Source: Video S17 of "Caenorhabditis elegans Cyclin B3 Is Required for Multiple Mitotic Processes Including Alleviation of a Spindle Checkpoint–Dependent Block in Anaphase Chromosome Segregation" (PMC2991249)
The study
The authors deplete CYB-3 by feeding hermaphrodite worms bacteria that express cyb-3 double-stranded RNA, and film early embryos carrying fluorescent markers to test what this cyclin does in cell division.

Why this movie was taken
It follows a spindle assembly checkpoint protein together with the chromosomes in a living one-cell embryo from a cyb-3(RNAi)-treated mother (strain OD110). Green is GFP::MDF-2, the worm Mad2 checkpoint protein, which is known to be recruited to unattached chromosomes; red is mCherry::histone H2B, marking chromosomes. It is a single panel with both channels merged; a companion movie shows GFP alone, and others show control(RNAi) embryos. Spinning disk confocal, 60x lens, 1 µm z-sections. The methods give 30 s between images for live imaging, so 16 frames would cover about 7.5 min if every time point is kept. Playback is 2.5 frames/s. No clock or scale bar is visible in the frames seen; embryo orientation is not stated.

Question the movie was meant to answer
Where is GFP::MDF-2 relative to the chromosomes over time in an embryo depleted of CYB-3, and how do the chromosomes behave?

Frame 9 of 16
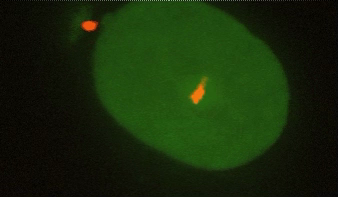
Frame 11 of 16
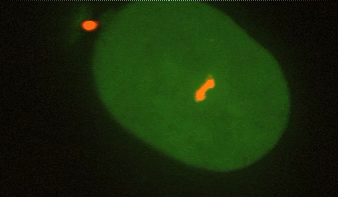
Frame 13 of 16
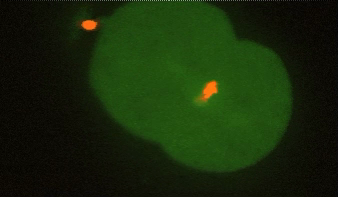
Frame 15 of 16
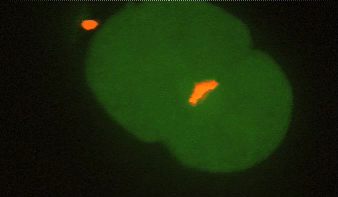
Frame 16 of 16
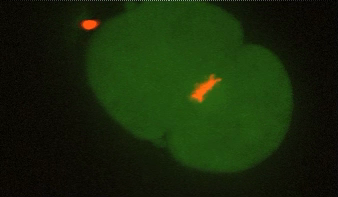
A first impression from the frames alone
The cortex furrows while the sisters remain one MDF-2-bearing mass. Seen: opposed indentations appear by frame 12 and become clefts by frame 16, while mCherry::H2B stays one body. The GFP-only companion shows MDF-2 still on it. Established: furrowing normally follows the fall in Cdk1 activity that accompanies sister separation. Inference: the cortex leaves mitosis while the chromosomes stay in a checkpoint-like state. Possible causes are local or partial cyclin loss, low total Cdk1 activity without CYB-3 that lets the furrow start early relative to the APC, or slippage at the cortex only. The late furrow may have been noted by the authors, but the background does not explain a split between cortex and chromosomes.

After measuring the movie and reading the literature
Cell pinches while its chromosomes stay unseparated
In each of three worm embryos depleted of the cyclin CYB-3, the cell surface began to pinch in two while the chromosomes stayed one undivided plate, as the source paper already says; in the one embryo carrying the marker, a "not ready" checkpoint protein was still on that plate.

What cannot be tested comes first: no movie here reports Cdk1 activity, cyclin levels, securin or RhoA, so the reader's causes stay open, and MDF-2 during furrowing can be examined in one embryo only.

In a normal one-cell worm embryo the sister chromatids part and the furrow follows. In 3 of 3 CYB-3-depleted embryos opened, the furrow forms around one undivided plate. In the main movie the outline is smoothly convex to frame 11 and notched from frame 12, with opposed indentations about 12-13 and 5-9 px deep. The gap shrinks by only 12-13%, so this is the opening of a furrow and not a finished division. H2B stays one connected body in all 16 frames, while the same segmentation splits the control plate at frame 11, two frames before its furrow. In the GFP-only companion, MDF-2 stands 0.91-0.98 above cytoplasm in frames 12-15, against no enrichment on the control plate. It drops to 0.73 at frame 16; this counts against a steady signal, but is a single frame in which H2B also dims.

In S6 the notch grows from frame 42 with one H2B body. In S8 the poles fragment around an intact plate as the cell pinches, though its notch depth could not be measured. With MDF-1 also depleted (S10), sisters split at frame 34, together with the first indentation.

The interpretation needs trimming. Chromosomes and the rest of the cell do part ways. 'Cortex only' fails, because centrosomes and poles break down too. 'Early furrow' fails in absolute time: by eye, about 5-9 min after envelope breakdown in three depleted embryos against 3-3.5 min in one control, and Fig S4 agrees. The furrow is early only relative to the missing anaphase.

The source paper reports the phenomenon. Its Results say furrow ingression occurred while chromosomes stayed condensed and aligned, that the furrow often cut them, and that other events proceed without segregation. MDF-2 is said to remain throughout the prolonged metaphase, defined to last until centrosome breakdown. The Discussion finds the continuing centrosome cycle puzzling and points to lost cyclins. Fig 5A stops at 4:00, before the furrow. The nearest outside result is in Drosophila, where CycB3-depleted cells sometimes divide through unsegregated chromosomes.

What is left is MDF-2 strength set beside furrow onset in a single embryo. It is a detail, and I score it low.

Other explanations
(1) Two chromosome sets stacked along the optical axis in the main movie: about 3%. The z-stack is not available, so not directly tested. Against: S6 and S8 show the plate edge-on between two in-plane poles, undivided. (2) Pseudocleavage rather than cytokinesis: about 3%. Against: the control one is over before envelope breakdown; here the notch comes after plate formation, and in S6 and S8 it persists and lies near the plate or mid-spindle. (3) Furrow starting EARLY because Cdk1 is low: came out against in absolute time. Envelope breakdown to furrow, by eye, about 1 frame error, 30 s per frame from Methods: control S15 about 3-3.5 min, S17 about 5-5.5 min (breakdown may precede frame 1, which would lengthen it), S6 about 7.5-8 min (timestamps), S8 about 8-9 min. Fig S4 agrees: control is furrowing at 4:00, the cyb-3 embryo shows no clear furrow at 5:00. Early relative to the missing anaphase is still true. n = 3 depleted against 1 control movie, different strains, so no rate claim. (4) 'Slippage at the cortex only': against, as centrosomes and poles break down too. (5) Local cyclin loss: untestable here.

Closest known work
PMC2991249 (source, opened): same phenotype, strain and movie; reports furrowing around the plate and MDF-2 retention, but in separate passages. PMC7660922 (passages opened), nearest outside paper: Drosophila CycB3-depleted cells that do not enter anaphase sometimes undergo cytokinesis through a mass of unsegregated chromosomes, with CycB-GFP persisting on chromosomes and centrosomes, and it cites an earlier role of CycB3 in restraining furrowing. Same split; differs in species, cell type and marker. PMC3411242 (passages opened): extra cyb-3 copies alter anaphase timing; no furrow passage returned. PMC6706241 (search abstract only). Left as new: only the joint timing of MDF-2 level and furrow onset, one embryo.

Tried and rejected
First mask at a fixed threshold followed out-of-focus glow; replaced by 0.62 x cytoplasm. Frame-top cropping and the polar-body side give false notches upper left (e.g. frame 12, (44,108)), ignored. The gap scan sits at its search limit in frames 1-11, so it is only a before/after comparison. In S6 notches of 38-51 px near the top edge from frame 45 are mask failures, and S8 notch depths are unusable. My first report said sisters part before the furrow in S10; measured, they coincide within about a frame. Bleaching is mild (cytoplasm 88 to 79 in S16). Rejected: repeated frames, early furrow in absolute time, cortex-only exit.

